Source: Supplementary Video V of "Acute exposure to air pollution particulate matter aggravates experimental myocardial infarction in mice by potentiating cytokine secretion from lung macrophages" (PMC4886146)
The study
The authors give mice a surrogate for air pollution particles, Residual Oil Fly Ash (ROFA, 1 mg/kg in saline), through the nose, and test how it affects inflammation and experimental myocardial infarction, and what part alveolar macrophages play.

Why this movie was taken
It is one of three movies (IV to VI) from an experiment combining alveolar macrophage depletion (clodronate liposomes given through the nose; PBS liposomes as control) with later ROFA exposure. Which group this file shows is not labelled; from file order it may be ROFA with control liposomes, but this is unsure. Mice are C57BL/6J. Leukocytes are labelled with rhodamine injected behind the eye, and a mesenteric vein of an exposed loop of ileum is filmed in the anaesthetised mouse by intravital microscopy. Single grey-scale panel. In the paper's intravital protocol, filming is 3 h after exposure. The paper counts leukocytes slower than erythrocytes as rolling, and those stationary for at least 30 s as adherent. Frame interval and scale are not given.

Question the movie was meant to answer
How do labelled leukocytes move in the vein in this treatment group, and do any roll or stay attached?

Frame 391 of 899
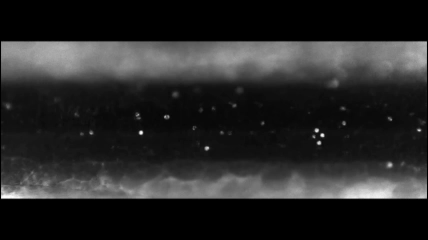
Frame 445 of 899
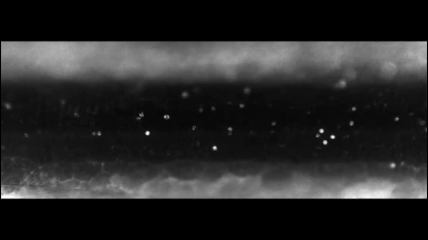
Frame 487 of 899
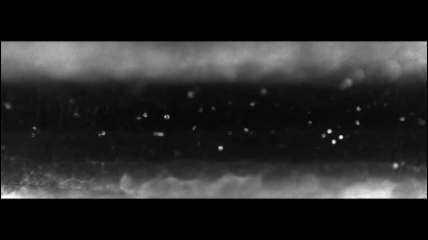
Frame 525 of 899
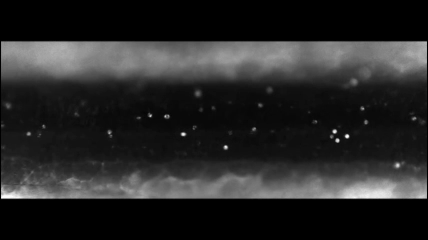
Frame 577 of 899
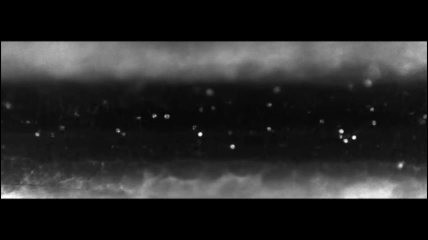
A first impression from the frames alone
Every leukocyte that reaches one spot in a lane loses its grip there. Frames, read by hand from the contact sheets: four rollers in the same lane reach nearly the same place at different times, and each slips or runs there. A faint cell vanishes from it at 385-391. The bright roller starts its streaked run there at 461-487. The brighter member of a later pair jumps there at 717-743, and its faint partner, after a long creep, smears there at 805-820. The three cells that stay visible run several diameters at roughly three to six times their earlier pace. I found no cell that crossed this stretch of the lane without a slip. The notes treat these as separate random bond failures; a shared place at different times instead suggests a fixed feature. Inference: the endothelium may have a selectin-poor stretch or a cell border there, or the wall may bulge and raise local shear. Caveats: only four cells; the brighter pair member also jumped slightly earlier; a roller in a lane about three diameters away does not speed up on entry.

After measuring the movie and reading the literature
Rolling leukocytes lose grip at fixed wall spots
In a vein of a mouse given pollution particles, all four white blood cells seen to roll along one track to a certain place sped up or let go there at different times, and the same happened at a different place in a vein of a control mouse, which suggests, without proving it, that the vessel wall has fixed stretches of weaker grip.

First, what could not be tested: these movies carry no label for selectins or cell borders and no flow tracer, so the cause of the pattern stays an inference.

Leukocytes roll on short-lived bonds, and their speed is expected to be irregular. Chance bond failure should not pick the same place for different cells. In the lane at y~129-135 px, 4 of 4 cells that reach x~152-156 lose grip there, at frames ~389, 486, 727 and 810 (chance 0.002). Three run on to x~190 at 0.63-0.64 px/frame, then slow. The fourth disappears, and a similar cell appears 68 px downstream one image later; identity is likely, not proved.

The rest of the movie supports shared places. Lane-sharing cells that pass at least 60 frames apart have matching speed profiles (r=0.62, null 0.04+-0.10). This holds with no cell used twice (6 pairs, r=0.59) and with both of the lanes that prompted it left out (4 pairs, r=0.64, p=0.0007). Flow pulses are not the cause (same-time correlation 0.015), and the fixed cells do not move.

Not everything agrees. C slips earlier too, so its gain is 2.1-fold against about 4-fold for B and D. A second fast stretch at x 60-74 is present in 3 of 5 cells and an edge at x~229 in 1 of 2; the C-A profile match is negative once A's jump is removed. A cell at y~114 also runs fast at x~172-208, and one at y~148 also slows after x~196, so the feature may be wider than the lane.

It repeats in MOESM5, the saline control by its legend: 4 of 4 cells in one lane let go or speed up at x~293, while one 6-10 px aside slows; at x~336 only 3 of 4 vanish. It is therefore not a ROFA effect. MOESM4 gives a weak trace (r=0.20, p=0.025); MOESM2, 3 and 7 have too few cells.

I favour fixed patches of weaker and stronger grip on the wall, at about 70%, with local wall shape or shear as the main rival. 'Selectin-poor' and 'cell border' are untested.

The paper counts rollers and averages velocity over 100 um (Figs 2, 6 and supplement), and does not show this. The nearest paper opened (PMC9827561) ties adhesion sites to uneven ICAM-1 in culture. What is left as new is shared release places during rolling in living veins; older work I could not open may anticipate it. Decisive test: P-selectin, VE-cadherin and near-wall beads in the same vein.

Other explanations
1) Local wall shape or shear, ~22%. For: the y~114 and y~148 cells above; weak r at 8-14 px. Against: lanes at y~148 and y~91 do not speed up at 156-190 (ratios 0.94, 0.65), y~102 hardly (1.16); vertical spot width of B unchanged (1.32/1.28/1.30 px). Peak brightness is 10-25% lower in the fast stretch (B 209 to 182, C 102 to 92, D 50 to 39), which motion blur or a small focus change would both give. Not excluded.
2) Independent random bond failure, ~3% as sole cause. Tether breaks do give jumps (PMC4928115), but shared places fail the shuffle tests. It remains the simplest account of C's extra slip and of non-unanimous edges.
3) Fixed cells at x~193 and ~229 obstructing or shielding, ~4%. They lie near the braking point and the 229 edge; no bright one lies at the 155 onset, and masking their surroundings leaves r=0.57.
4) Flow pulses: same-time correlation 0.015 over 360 pairs. Rejected.
5) Tissue motion, held frames or compression, ~1%: fixed cells stay put; held images cannot make a shared 36-px stretch.
6) Cell contact: partners differ and B and D cross alone; does not set the place.
In MOESM5, vanishing could in part be leaving focus rather than detaching; not separable there.

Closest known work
Nearest opened: PMC9827561 (passages): uneven ICAM-1 between cultured endothelial cells sets where neutrophils adhere and cross. Same: endothelium fixes the place of a leukocyte step. Differs: in vitro, adhesion and crossing, and no preference for E-selectin-high cells. Left as new here: shared places of speed change and release during rolling, in living veins, without a label.
PMC4928115 (passages): tether breaks on P-selectin cause forward microjumps. Same: sudden acceleration. Differs: cell-intrinsic, flow chamber, no shared place in the passages read.
PMC5438556 (passages): rolling confined to DARC+ venules. Segment scale, not within one vein.
PMC4396399 (passages): endothelial P-selectin mobilisation controls venular rolling; no position dependence in the passages read.
PMC5154372 (not opened, abstract): mosaic VWF in endothelium.
From memory, unverified: older intravital work on rolling-velocity variation within venules and uneven P-selectin probably anticipates the idea; it was not in the collection searched (10 searches).

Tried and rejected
Flow pulses: same-time correlation 0.015. Pair dependence: disjoint pairs still r=0.59. Target-lane dependence: other lanes alone r=0.64. Fixed-cell masking: r=0.57. Withdrawn after checking: a second unanimous edge at x 336 in MOESM5 (3 of 4, not 3 of 3), a unanimous second fast stretch at x 60-76 here (3 of 5), a shared edge at x 229 (1 of 2), and the 'three to six times' speed-up for all cells (C is 2.1). C-A correlation turns to -0.14 once A's jump is removed. Spot width gives no bulge signal, but C's pre-zone width is contaminated by a partner. The first robustness run gave no output and was rerun as a check. Not possible here: ligand, junction and bead-flow maps; longer filming.

